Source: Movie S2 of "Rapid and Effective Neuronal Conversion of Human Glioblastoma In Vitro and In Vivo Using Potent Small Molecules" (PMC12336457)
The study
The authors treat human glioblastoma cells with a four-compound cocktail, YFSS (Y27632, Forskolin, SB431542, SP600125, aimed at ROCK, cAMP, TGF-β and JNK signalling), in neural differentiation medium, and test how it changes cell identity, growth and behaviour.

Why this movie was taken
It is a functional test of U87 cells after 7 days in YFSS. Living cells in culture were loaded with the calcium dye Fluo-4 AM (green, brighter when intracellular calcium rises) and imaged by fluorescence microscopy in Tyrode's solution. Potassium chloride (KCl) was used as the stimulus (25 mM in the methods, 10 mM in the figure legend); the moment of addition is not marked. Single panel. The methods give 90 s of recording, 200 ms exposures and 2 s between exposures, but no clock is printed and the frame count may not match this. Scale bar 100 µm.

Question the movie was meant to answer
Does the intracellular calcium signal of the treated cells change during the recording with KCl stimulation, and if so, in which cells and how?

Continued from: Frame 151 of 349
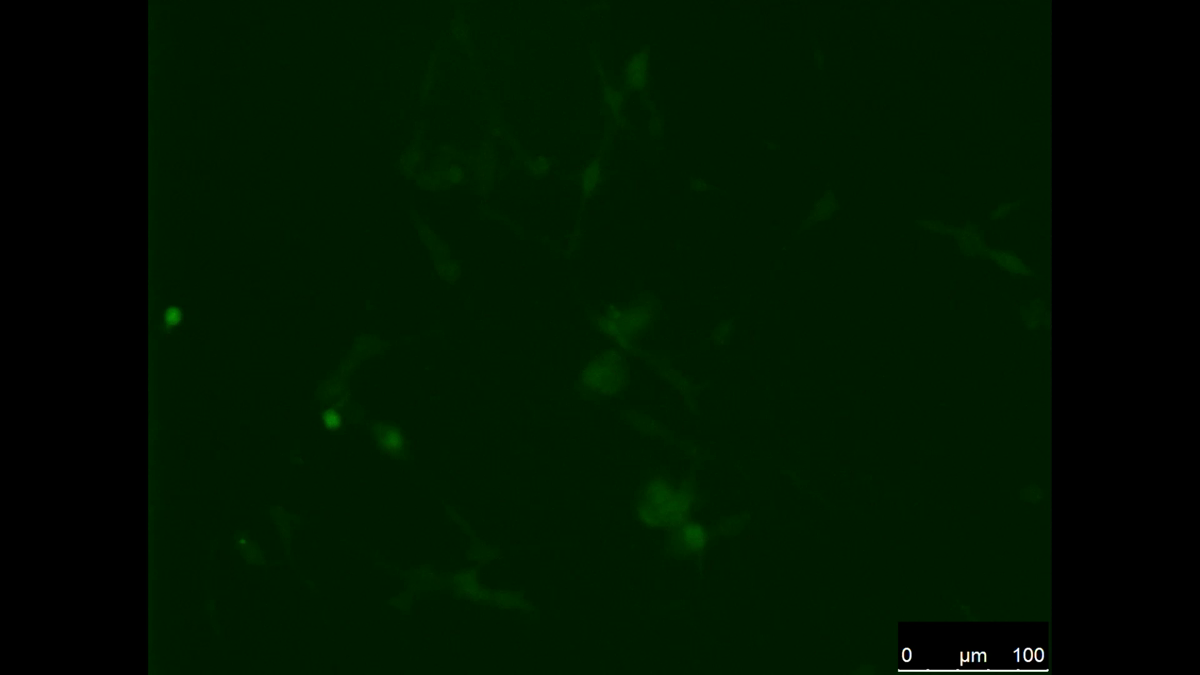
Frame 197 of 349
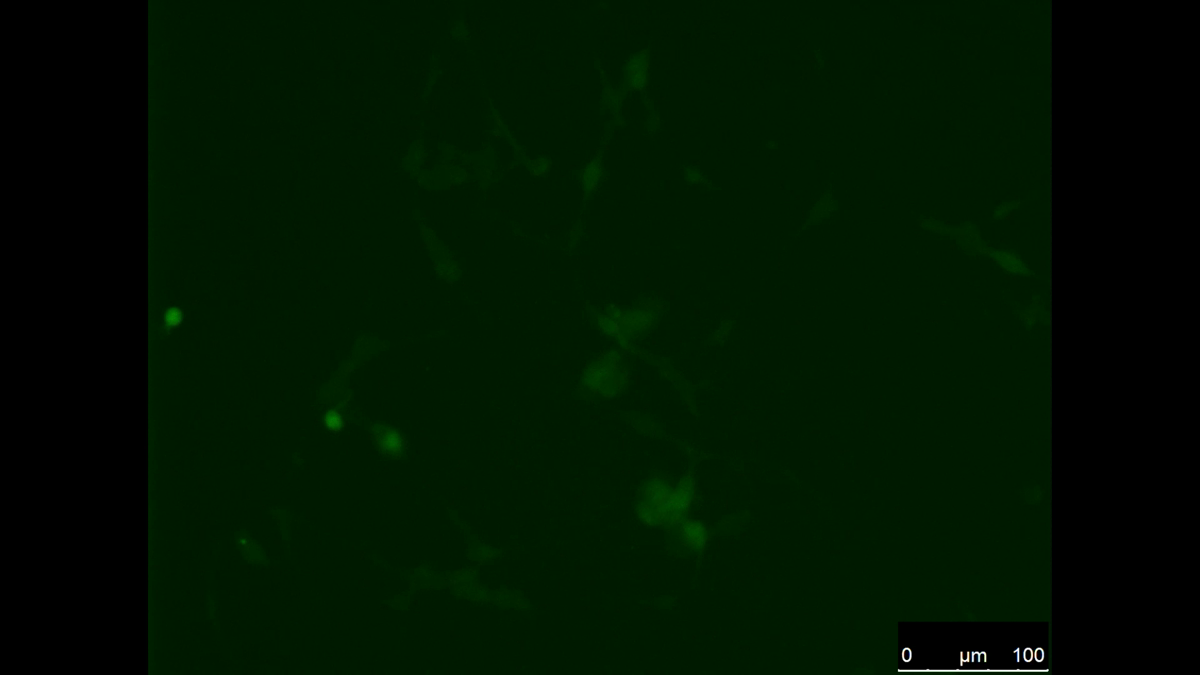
Most attached cells have now lost nearly all of their Fluo-4 rise, and the decline becomes a slow tail: the lower-left branched group and the lumpy cell of the upper-left cluster dim most, and the upper-centre pair slightly. The teardrop-shaped cell, the right-edge spindles and the clump do not fall at all. Because these cells hold steady under the same illumination, general bleaching cannot be the main cause of the earlier steep fall; slow leakage or clearance may explain the tail.

The small upper-centre cell behaves differently. It dims until about frame 181, then brightens again by about a third by frame 197, in summed as well as peak light, while sliding a further 7 µm or so. This could be a local calcium rise, as seen in other cells during retraction, but a retracting cell that thickens or enters focus would also brighten.

The haze over the upper-left group clears by frame 157 without any fall in its cells beyond the general trend. The formerly floating pair stays almost fixed beside the central spindle, supporting its having settled or snagged there, although slack flow is also possible.

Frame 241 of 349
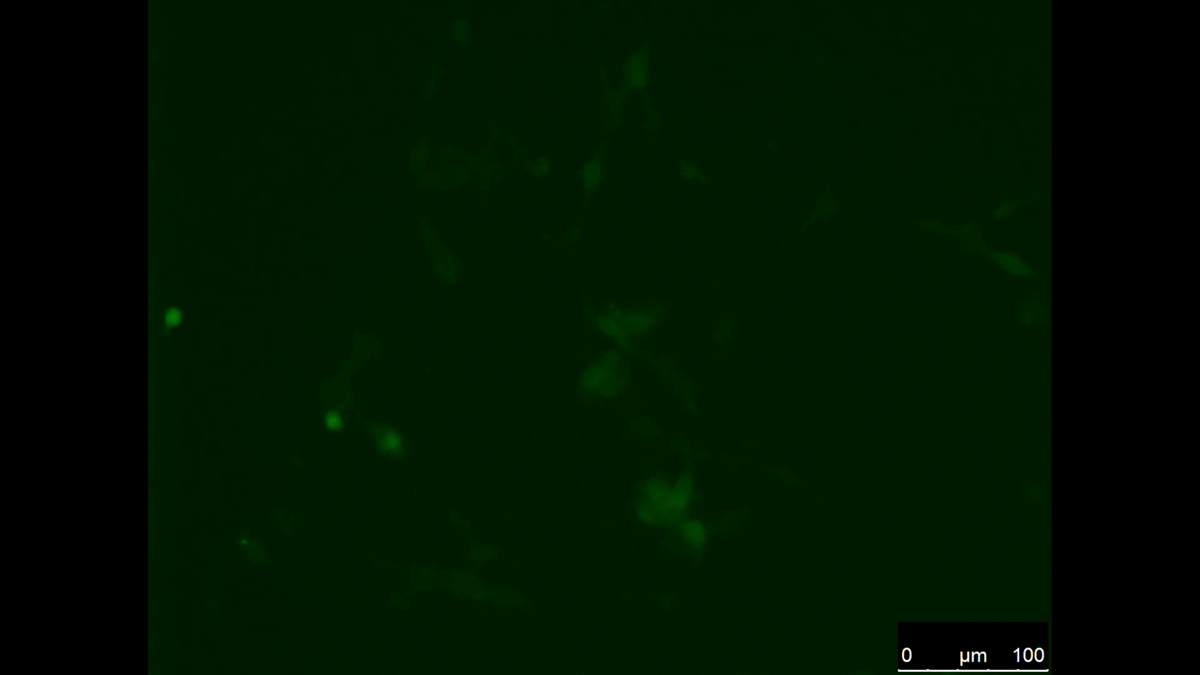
The attached cells are mostly flat near their starting Fluo-4 level. The lower-left branched group still fades slightly, while the right-edge spindles and the teardrop-shaped cell hold their brightness.

The small upper-centre cell is the exception: its second rise reaches a crest at about frames 205–235, with summed light roughly half again above its low point, then eases a little by frame 241. It moves a few micrometres further toward the upper-centre pair. No neighbour brightens with it, so this is a single-cell event, compatible with local calcium release or entry during retraction, or with the cell body becoming thicker as its processes withdraw.

The curved process beyond the clump is visible again from about frame 217, no longer as a double arch but as a nearly straight line. It has probably been pulled taut or lost an attachment. Its dimming at frame 241 coincides with a loss of fine detail across the whole picture, including empty background, so it reflects image compression rather than calcium or focus. The thin process rising from the upper-left group's right-hand cell dims in the same picture for the same reason.

The formerly floating pair remains beside the central spindle, without any visible calcium response in its neighbours.

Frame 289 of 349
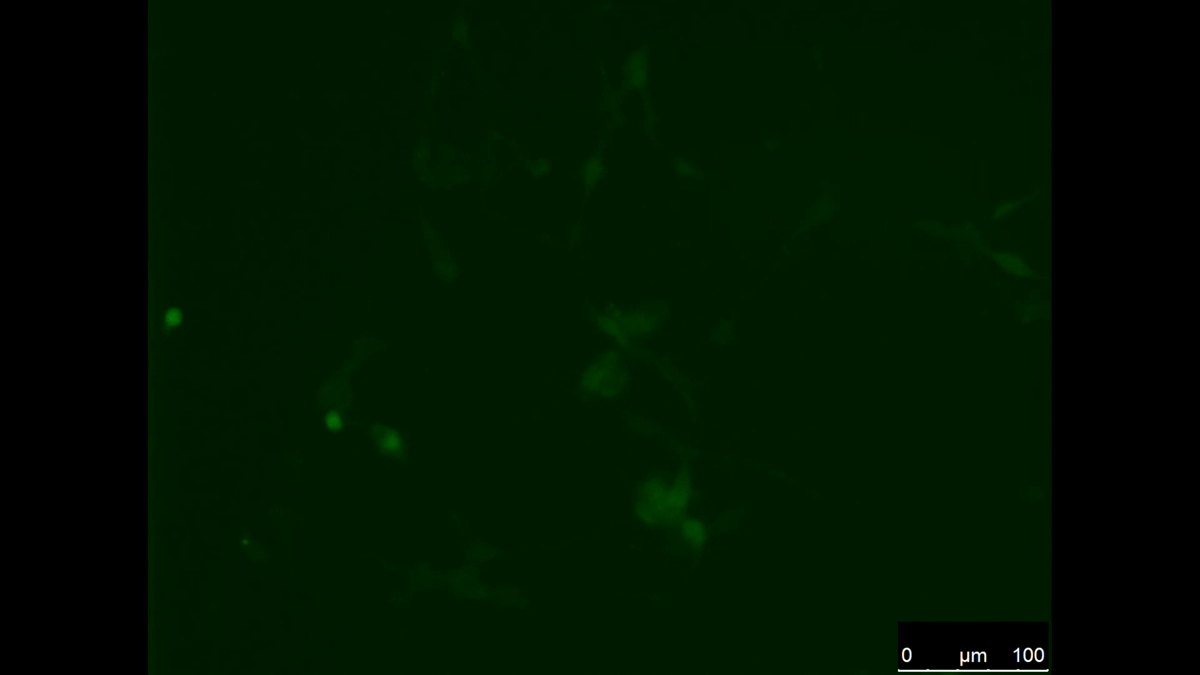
The attached cells now hold a nearly flat Fluo-4 signal. Calcium entry and extrusion are probably near a new balance in them, and the illumination causes little bleaching. The right-edge spindles, the clump and the teardrop-shaped cell remain the brighter attached structures, whereas the right-hand spindle has become one of the faintest. The two rounded cells dim by roughly 5%, as leaking dye from stressed cells might do.

The small upper-centre cell keeps most of its second rise without new growth, and its drift toward the upper-centre pair slows to about 2 µm over this interval. A prolonged elevation of this kind fits thickening after retraction at least as well as a calcium transient.

Thin processes still come and go, but fine detail in the empty background comes and goes with them, so these flickers come from image compression rather than local calcium signals.

The formerly floating pair stays in place, its lower body looking smoother and rounder. At frame 289 a very faint haze lies around the right-hand spindles, probably out-of-focus material overhead; the slight glow there should not be read as renewed calcium entry.

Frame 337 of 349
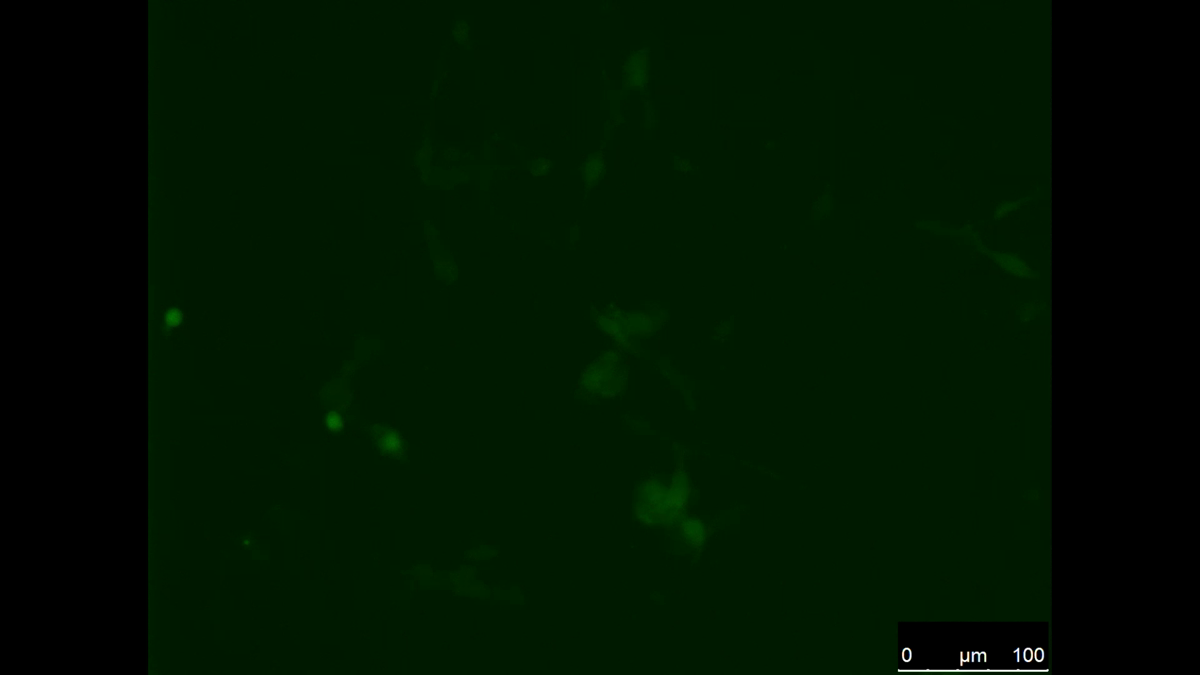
The attached cells show no new shared calcium response: most Fluo-4 signals are flat or slip very slightly. The small upper-centre cell loses its second rise, its summed light falling by about a third, so that event was transient; meanwhile it moves about 4 µm further. The right-hand spindle fades until little more than its upper body shows, while the clump, the teardrop-shaped cell and the right-edge spindles stay comparatively bright. The left rounded cell dims by roughly a tenth since frame 289 and the other by less, which dye leakage or slow calcium clearance could explain.

The faint haze around the right-hand spindles clears by frame 295 without any sharp fall in those cells, which supports floating material rather than calcium entry. The settled pair barely changes.

Overall, the cells show one early, nearly shared rise over about eight pictures, a short crest, a fall of similar order, and a long flat tail. That pattern is compatible with a transient KCl response, but unmarked stimulus timing, flow and focus changes leave its cause unproven, and it does not establish neuronal identity.

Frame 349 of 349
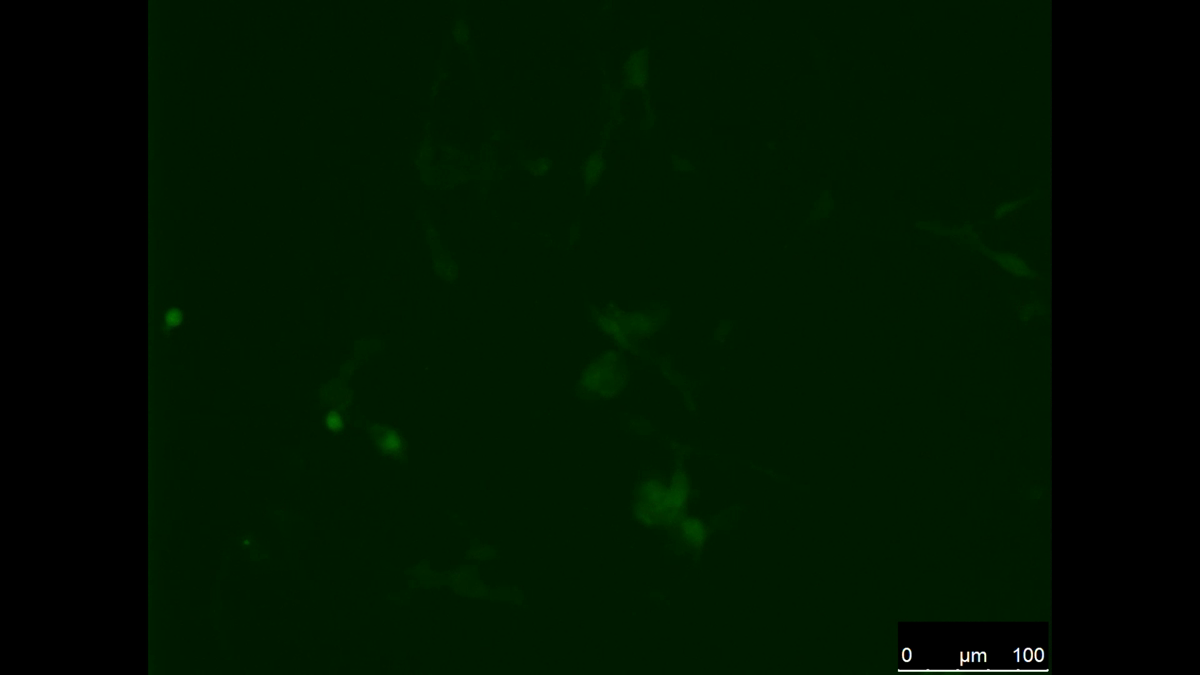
The attached cells end the recording without a new calcium response: the spindles, clump and two rounded cells keep almost the same Fluo-4 signal from frame 337 to 349, and the small differences in the faintest cells and thin processes are no larger than flicker between neighbouring frames. Calcium entry and extrusion may be nearly balanced, and the steadiness of the brighter attached cells argues against strong bleaching.

The settled pair stays beside the central spindle, and no loose cell crosses the field, so nothing here suggests strong flow or a late stimulus.

The early, widespread rise, already reversed in most cells, remains the only candidate KCl response, since the later brightening involved a single moving cell. Testing it would need a marked addition time, a fluid-only control and a calcium-free or channel-blocker condition.

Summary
The cells keep resting calcium low by pumping and storing it. KCl can depolarise their membranes, letting calcium enter through voltage-gated channels and raising Fluo-4 signal. About 58 separate pictures, one every six frames, make up the movie; at the stated 2 s spacing that is about two minutes.

Attached cells are faint through frame 25, brighten together from frame 31, reach half their rise near frame 43 and crest at about frames 67–85. They then fall: half the rise is gone by about frame 115 and nine tenths by frame 151 in a typical cell. From about frame 197 most stay flat near their starting level. No cell oscillates. One small upper-centre cell brightens again between about frames 181 and 300 while it moves.

A calcium transient fits this course. Bleaching does not, since signal is flat before the rise and steady in several cells afterwards. Sharpness rises and falls with brightness, so focus contributes, but summed light changes too. Loose cells start moving with the first step, and a floating pair settles near the central spindle by about frame 145.

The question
The movie answers partly. Fluo-4 signal changes in nearly all attached cells, about two- to sixfold at the crest. Narrow spindles in the upper centre and toward the right gain most; the clump and the club- and teardrop-shaped cells gain about threefold. Rises start together; falls are staggered, earliest in the right-edge spindles and the club-shaped cell. The rounded cells also brighten, but they overflow the display and are poor responders to judge.

The movie does not show that KCl caused the rise. Addition is unmarked, fluid moves and focus changes at the same time, and no vehicle or untreated control is included. The companion U251 movie shows a similar rise and fall, which shares these limits. Nor does it demonstrate neuronal identity: the migration of glioblastoma U-251MG cells in electric fields already depends on a voltage-gated calcium channel (PMC7332302).

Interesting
1. The spindles form a network of thin processes, some about 100 µm long, clearest at frame 79. They could be neurite-like extensions or the neurite-like tumour microtubes of other glioblastoma cultures (PMC11457690). Their presence is clear, their identity uncertain. Test with neuronal and microtube markers, gap-junction blockers and single-cell stimulation.

2. The small upper-centre cell loses sight of its processes and slides about 25 µm between frames 109 and 349, while the clump's curved process straightens. Near 0.3 µm/s, this is probably too fast for crawling and suggests recoil or retraction; other cells barely move, so it is not stage drift. Its second brightening could be local calcium or thickening. Test with membrane dye, z-stacks and fluid-only addition.

3. At frame 349 the teardrop-shaped cell, upper-centre pair and right-edge spindles remain about one and a half to two times their starting brightness, while other spindles return to or below theirs. They may clear calcium slowly, or have thickened. Confidence is low. Test with ratiometric dye and KCl washout.

